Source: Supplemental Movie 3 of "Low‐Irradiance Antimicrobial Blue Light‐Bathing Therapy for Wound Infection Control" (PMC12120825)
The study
The authors test long, continuous exposure to low-irradiance 410 nm blue light on wound bacteria, first in culture and then in infected skin wounds of rats. In culture they film bacteria under different irradiances, including a strain treated with a scavenger of reactive oxygen species and a mutant.

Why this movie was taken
Earlier work named catalase, an enzyme that breaks down hydrogen peroxide, as a molecular target of blue light. Here the cells are a catalase-deficient Staphylococcus aureus mutant (ΔkatA) in diluted brain heart infusion medium in a 96-well plate at 37 °C, on a laser-scanning confocal microscope (20× objective). Images are greyscale; no fluorescent marker is described. Three panels, left to right: 0 (no light), 1.4 and 7.0 mW/cm2, with light on continuously during filming. The printed clock runs from 0.00 to 4.00 h over 17 frames, so about 15 min apart if evenly spaced. Scale bar 20 µm. The strain is taken from the movie's caption; the frames themselves label only irradiance and time.

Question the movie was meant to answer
How do bacteria lacking catalase behave over time at each irradiance?

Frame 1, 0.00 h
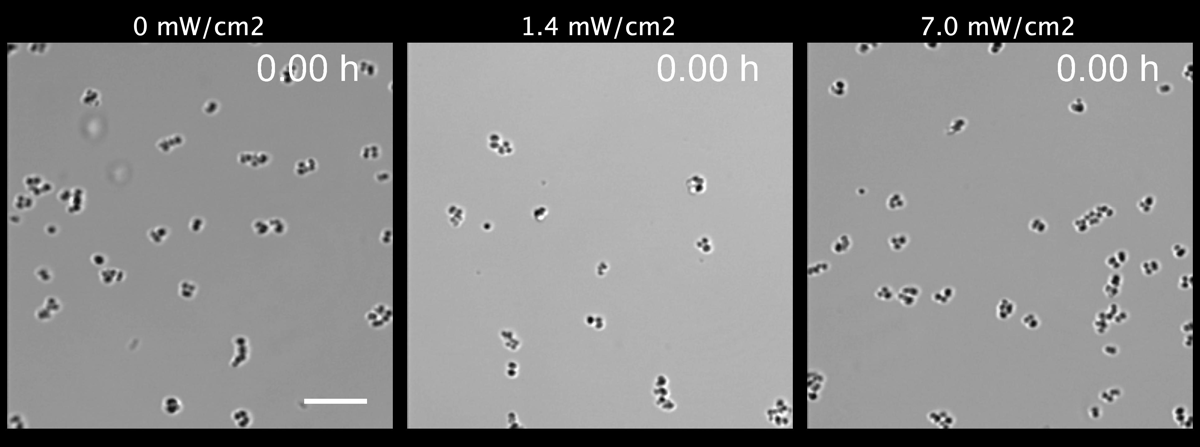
These *Staphylococcus aureus* cells are non-motile cocci that grow by splitting across a septum, with successive division planes turned at angles to one another. Daughters often stay joined by incompletely separated wall, so one founder becomes a pair, then a tetrad, then an irregular cluster. Aerobic metabolism constantly makes some hydrogen peroxide, which wild-type cells break down with the haem enzyme catalase (KatA). This ΔkatA mutant lacks it and must rely on other defences; in *S. aureus* the peroxidase AhpC is known to compensate partly.

Light at 410 nm is absorbed strongly by porphyrins, which pass the energy to oxygen and generate reactive species, and blue light has also been reported to inactivate catalase itself. With that target already gone, the experiment asks how much light the cells can tolerate, and whether damage slows growth, stops it or kills.

At 0.00 h all three populations look alike: single cocci, pairs and small clusters of dark, compact cells, consistent with recent division and incomplete separation. Intact-looking cells are not proof of viability, and no light effect is visible yet. The 1.4 mW/cm2 field starts with fewer cells, so growth should be judged cluster by cluster against each field's own start.

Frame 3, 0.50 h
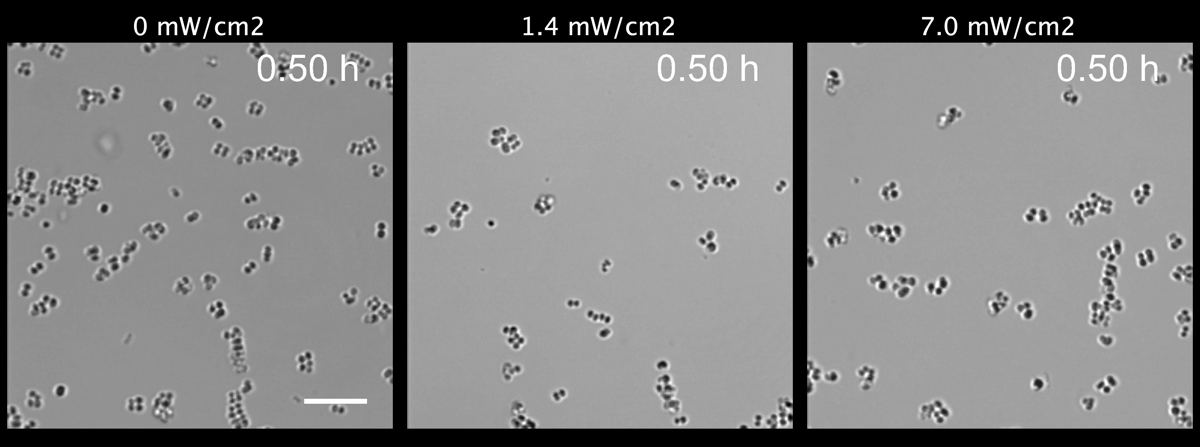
Without light, the ΔkatA cells are dividing quickly. Clusters gain cells and lengthen into rows, so losing catalase alone does not stop growth here. Visible cells nearly triple in half an hour, partly because pairs settle or drift into formerly empty spots, so not every added cell was born in view.

At 1.4 mW/cm2 visible cells have doubled, but the response is uneven. A former trio has become a row of four with another cell or pair beside it, while a neighbouring trio stays three cells that visibly enlarge at each step. Those cells still make mass and wall but have not visibly completed a septum. They may simply be between divisions, or oxidative damage may be delaying division.

At 7.0 mW/cm2 growth is slower but has not stopped. Settled clusters show roughly a third more cells than at the start; a pair has become two separate pairs and a trio four cells, though arrivals add to the gain. Other groups, such as one tetrad, keep their number while their cells enlarge. Cells are on average only slightly larger, so division seems to lag behind growth a little at most. Delivered doses are only about 2.5 and 12.6 J/cm2, and neither lit field shows clear lysis, so death cannot be inferred.

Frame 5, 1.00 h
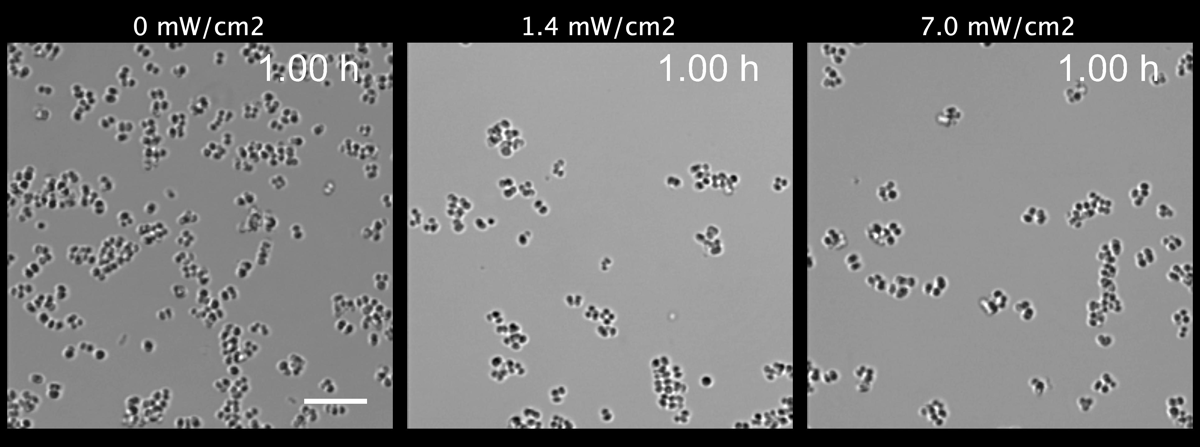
The cells at 1.4 mW/cm² keep dividing, while growth at 7.0 mW/cm² has stopped. At 1.4 mW/cm², the row of four has become two tetrads, with one half dividing before the other: each cell formed a new septum turned from the last, as *S. aureus* normally does (PMC7427965). The trio of large cells now exceeds three, so its earlier delay was not an arrest, though a smaller trio remains unchanged. Another cluster has come apart into separate groups, so part of this spread is dispersal and arrival.

Without light, clusters expand and fill gaps faster, partly through new arrivals.

At 7.0 mW/cm², settled clusters still gained some cells and area up to 0.75 h, about 19 J/cm², and then froze: number, size and arrangement are the same at 1.00 h. In total they grew by about half, less than one round of division. Mass gain and septation ended within the same quarter hour, so biosynthesis has probably stalled as well as division, perhaps through oxidative damage to metabolic enzymes or membranes. KatA is absent, so inactivating it cannot explain this block. Cells still look intact at about 25 J/cm², so this is growth arrest without visible lysis; viability remains unknown.

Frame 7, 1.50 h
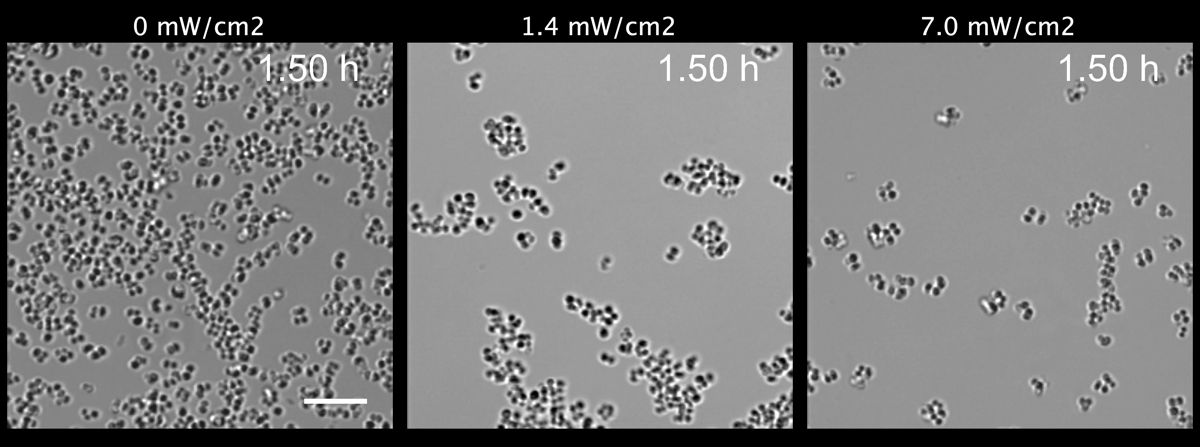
The ΔkatA cells at 1.4 mW/cm² are still dividing after about 7.6 J/cm². One isolated cluster has become a fuller, rounder group with more cells, and a compact column has broadened into an irregular colony as septa form in varied planes. Part of that gain is arrival: groups appear in empty medium beside it, and a trio attached to the neighbouring tetrads has largely come away. One tiny group remains undivided, so tolerance or starting condition varies between cells.

Without light, growth and recruitment are closing the gaps, and cells now nearly carpet one side of the field.

At 7.0 mW/cm², clusters keep their membership and almost no newcomers settle. This strengthens the case for arrest and hints that suspended cells are not multiplying either. Growth ended here between about 12.6 and 19 J/cm², a dose the weaker light has not yet delivered, so total dose and dose rate cannot yet be separated. A slower photon supply may let peroxidases and repair keep pace with damage.

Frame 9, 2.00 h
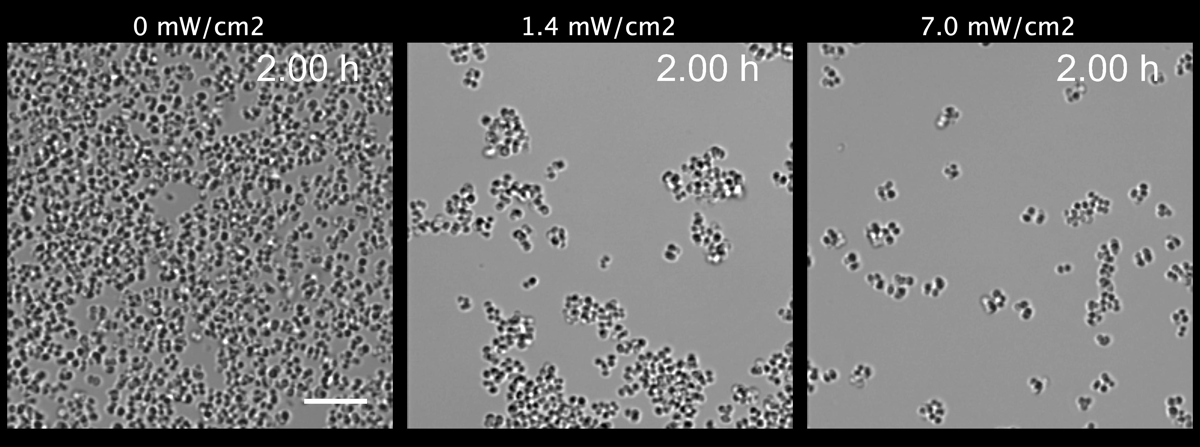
The ΔkatA cells at 1.4 mW/cm² are still completing divisions. An isolated pair has become a tetrad-like group, another pair became a small cluster by 1.75 h, and the short row near the large colony has filled into a compact patch. Many daughters look smaller than the swollen cells before them, so enlarged cells are probably now splitting, although a focus shift could add to this. Bright, out-of-focus cells within clusters suggest some daughters are being pushed above the first layer. The tiny dim group stays undivided.

Without light, growth and settling have produced a nearly continuous carpet.

At 7.0 mW/cm², established clusters remain arrested without obvious lysis at about 50 J/cm². Two small groups settle in empty medium, so a few suspended cells persist, but the one present since 1.75 h has not grown. The weaker light has delivered about 10 J/cm², just short of the 12.6 J/cm² comparison point.

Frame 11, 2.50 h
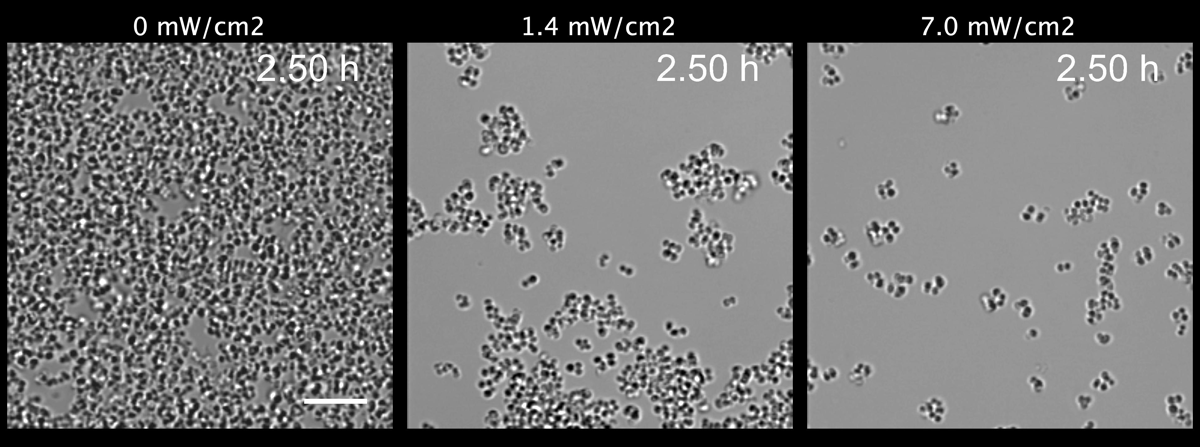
The settled ΔkatA clusters at 1.4 mW/cm² grow until about 2.25 h and then almost stop, as the dose reaches 12.6 J/cm². Over the first quarter hour eight tracked clusters gain roughly a sixth more visible cells, and an isolated pair becomes a tetrad-like group; over the second they gain hardly any. Growth at 7.0 mW/cm² ended between about 12.6 and 19 J/cm², so slowing here at a similar total dose, delivered five times more slowly, suggests that damage accumulates rather than being repaired between photons. Age and crowding differ between the fields, however, so the comparison is not clean.

The tiny dim group stays undivided, as does a pair that settled as one cell before 2.00 h. Some apparent growth is rearrangement: a neighbouring small group merges into a filling cluster, raised cells spread off the colonies, and several small groups arrive by 2.50 h, including a pair beside the dim group.

Without light, cells fill most remaining gaps. At 7.0 mW/cm², clusters remain arrested without obvious lysis at about 63 J/cm², with only one tiny newcomer.

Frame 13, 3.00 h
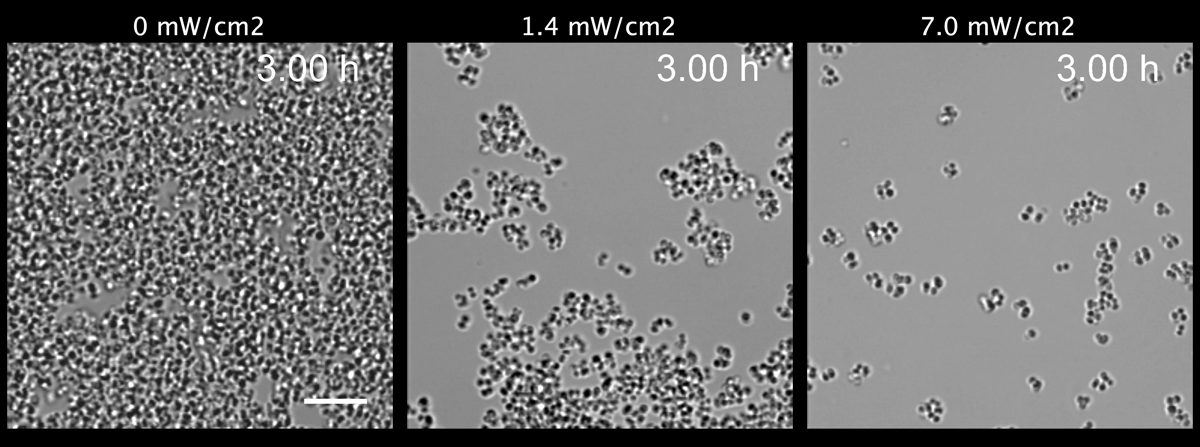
Growth of the settled ΔkatA clusters at 1.4 mW/cm² has effectively stopped by 2.75 h, about 14 J/cm². The clear exception is one small isolated cluster of about five visible cells, which becomes a compact ring of about eight by 2.75 h, then loosens into an irregular group without further gain. Division is the likely cause, though stacked cells dropping into the first layer could contribute. Most other isolated clusters barely change after 2.50 h and look the same at 2.75 and 3.00 h, and the tiny dim group and neighbouring pair remain undivided. Most of the field's gain now comes from arrivals: a cluster settles near one colony, cells bridge to another, and short chains appear beside the large colony. A single round newcomer also stays undivided. The stop comes at a total dose close to the one that ended growth at 7.0 mW/cm², which favours accumulated damage over dose rate.

Without light, the near-confluent carpet shifts its remaining gaps and brightens with overlapping cells, so growth is probably moving into depth and cover no longer measures it.

At 7.0 mW/cm², arrest holds at about 76 J/cm², with no regrowth or obvious lysis.

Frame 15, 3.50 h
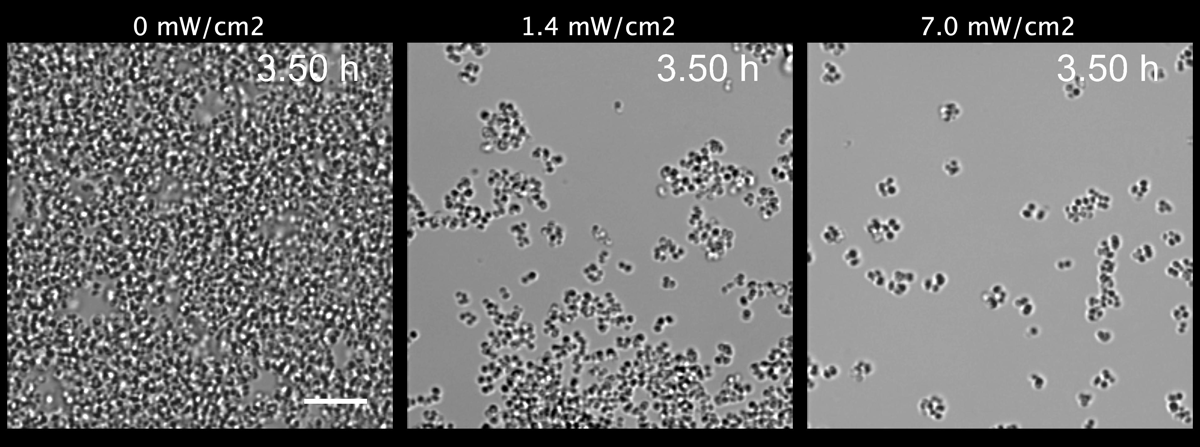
The settled ΔkatA clusters at 1.4 mW/cm² stay at the standstill they reached by 2.75 h, now after about 17.6 J/cm². The isolated clusters keep the same outline and membership, changing no more between frames than the arrested clusters under strong light, and the neighbouring pair and tiny dim group stay undivided. Most change is traffic: a small group settles beside the dim group, a chain arrives around the large single cell, and another pair comes and goes. The large colony loosens and rearranges, so I cannot exclude divisions inside it. Starvation is an unlikely cause, since far denser unlit cells grew past this stage. The halt holding without recovery suggests that continued weak light keeps damage ahead of repair.

Without light, the carpet stays near-confluent. Its cells look smaller and brighter at 3.50 h, but the change is abrupt from one frame to the next, so it is probably focus rather than division or starvation.

At 7.0 mW/cm², arrest holds at about 88 J/cm² without obvious lysis.

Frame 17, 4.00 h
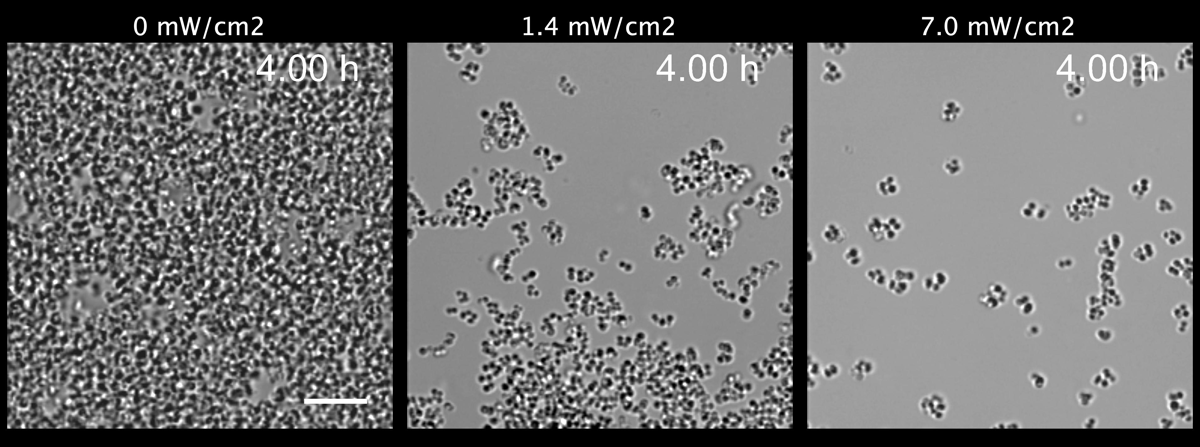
At 1.4 mW/cm² the settled ΔkatA clusters remain at a standstill after about 20 J/cm². The isolated clusters keep their membership, and the persistent pair near the dim group still has not divided. New short chains and small groups settle in open medium, while loosely held groups shift or leave. These arrivals suggest that suspended or distant cells multiplied earlier, but not that division continues now. Growth followed by stalling fits damage gradually outrunning repair and the remaining peroxidases.

At 7.0 mW/cm², settled clusters stay arrested to about 101 J/cm², still without obvious lysis. They could be dead or dormant. In other work with *S. aureus* in buffer, a similar dose of 405 nm light cut viable counts only about tenfold (PMC5068139), so many may still be alive, although those cells did not lack KatA; regrowth in darkness or plating would tell.

Without light, the near-confluent carpet persists with little further change in cover.

Over four hours, cells lacking catalase grow in darkness, stop after about two and a half hours under weak light and stop within three quarters of an hour under strong light. KatA loss cannot be the only route to inhibition, but its contribution needs a matched wild-type comparison.

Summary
*Staphylococcus aureus* ΔkatA cells grow by septation in successive, turned planes, and their daughters tend to stay attached as clusters. Without catalase they must rely on other peroxide defences, probably including AhpC (PMC9495333). In darkness these suffice: scattered pairs and small clusters become crowded groups by 1 h and a near-continuous carpet by 2 h, through division plus settling, then overlap in depth.

At 1.4 mW/cm², visible cells double in the first half hour and cells keep dividing unevenly. A row of four becomes two tetrads by 1 h, and isolated pairs still become tetrads around 2 h. Settled clusters slow sharply after 2.25 h and have stopped by about 2.75 h, while loose cells still arrive and rearrange to 4 h.

At 7.0 mW/cm², settled clusters grow by about half, less than one full round of division, and freeze by 0.75 h. They keep their membership to 4 h without obvious lysis. Porphyrin-driven oxidative damage is the likely cause, but nothing here reports it directly. In the companion film of USA300 cells given the scavenger DMTU, multiplication continues at 7.0 mW/cm², whereas without it USA300 soon stops; this supports reactive oxygen species, though in another strain.

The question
The movie answers this clearly for settled-cell growth, only partly for mechanism. ΔkatA cells multiply freely without light, grow and then stall at about 2.5–2.75 h at 1.4 mW/cm², and arrest by 0.75 h at 7.0 mW/cm². The 0 and 1 h frames show early arrest under strong light; the 2 h frame separates all three conditions; the 3 and 4 h frames show the standstill under weak light and lasting arrest under strong light. Arrivals and unequal starting numbers prevent simple cell counts from giving growth rates. Light still inhibits cells lacking KatA, so inactivating KatA is not light's only route. In the companion USA300 film, untreated cells at 1.4 mW/cm² are still multiplying at 4–4.5 h, well beyond the dose that stopped ΔkatA. Losing catalase may therefore lower tolerance of weak light, but strain and starting density differ, so a matched parent is needed; killing needs viability tests.

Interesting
1. At 7.0 mW/cm², cell gain and area gain end together by 0.75 h, with cells only slightly enlarged. Light may halt biosynthesis and septation almost at once, rather than blocking septation first. Confidence is moderate, because frames are 15 min apart and focus changes apparent size. Labelling new wall with fluorescent D-amino acids and FtsZ, with single-cell tracking, would test this.

2. Weak light stops settled clusters at roughly 12.6–14 J/cm², close to the 12.6–19 J/cm² at which strong light does. Damage may depend largely on accumulated dose, with repair buying little over this fivefold range. Confidence is low to moderate, with one field per condition. Delivering matched doses at several irradiances, with dark intervals and heating controls, would separate dose from rate.

3. At 1.4 mW/cm², one tiny dim group stays undivided while nearby clusters multiply. It may be dormant, already damaged or dead, or not bacterial. That it failed to divide is fairly certain, as its size is steady for 4 h; the cause is not. Tracking many founders before and during light, followed by dark recovery, would distinguish these; a membrane dye alone may mislead, since SYTOX green uptake did not rise in *S. aureus* after 405 nm exposure (PMC5068139).

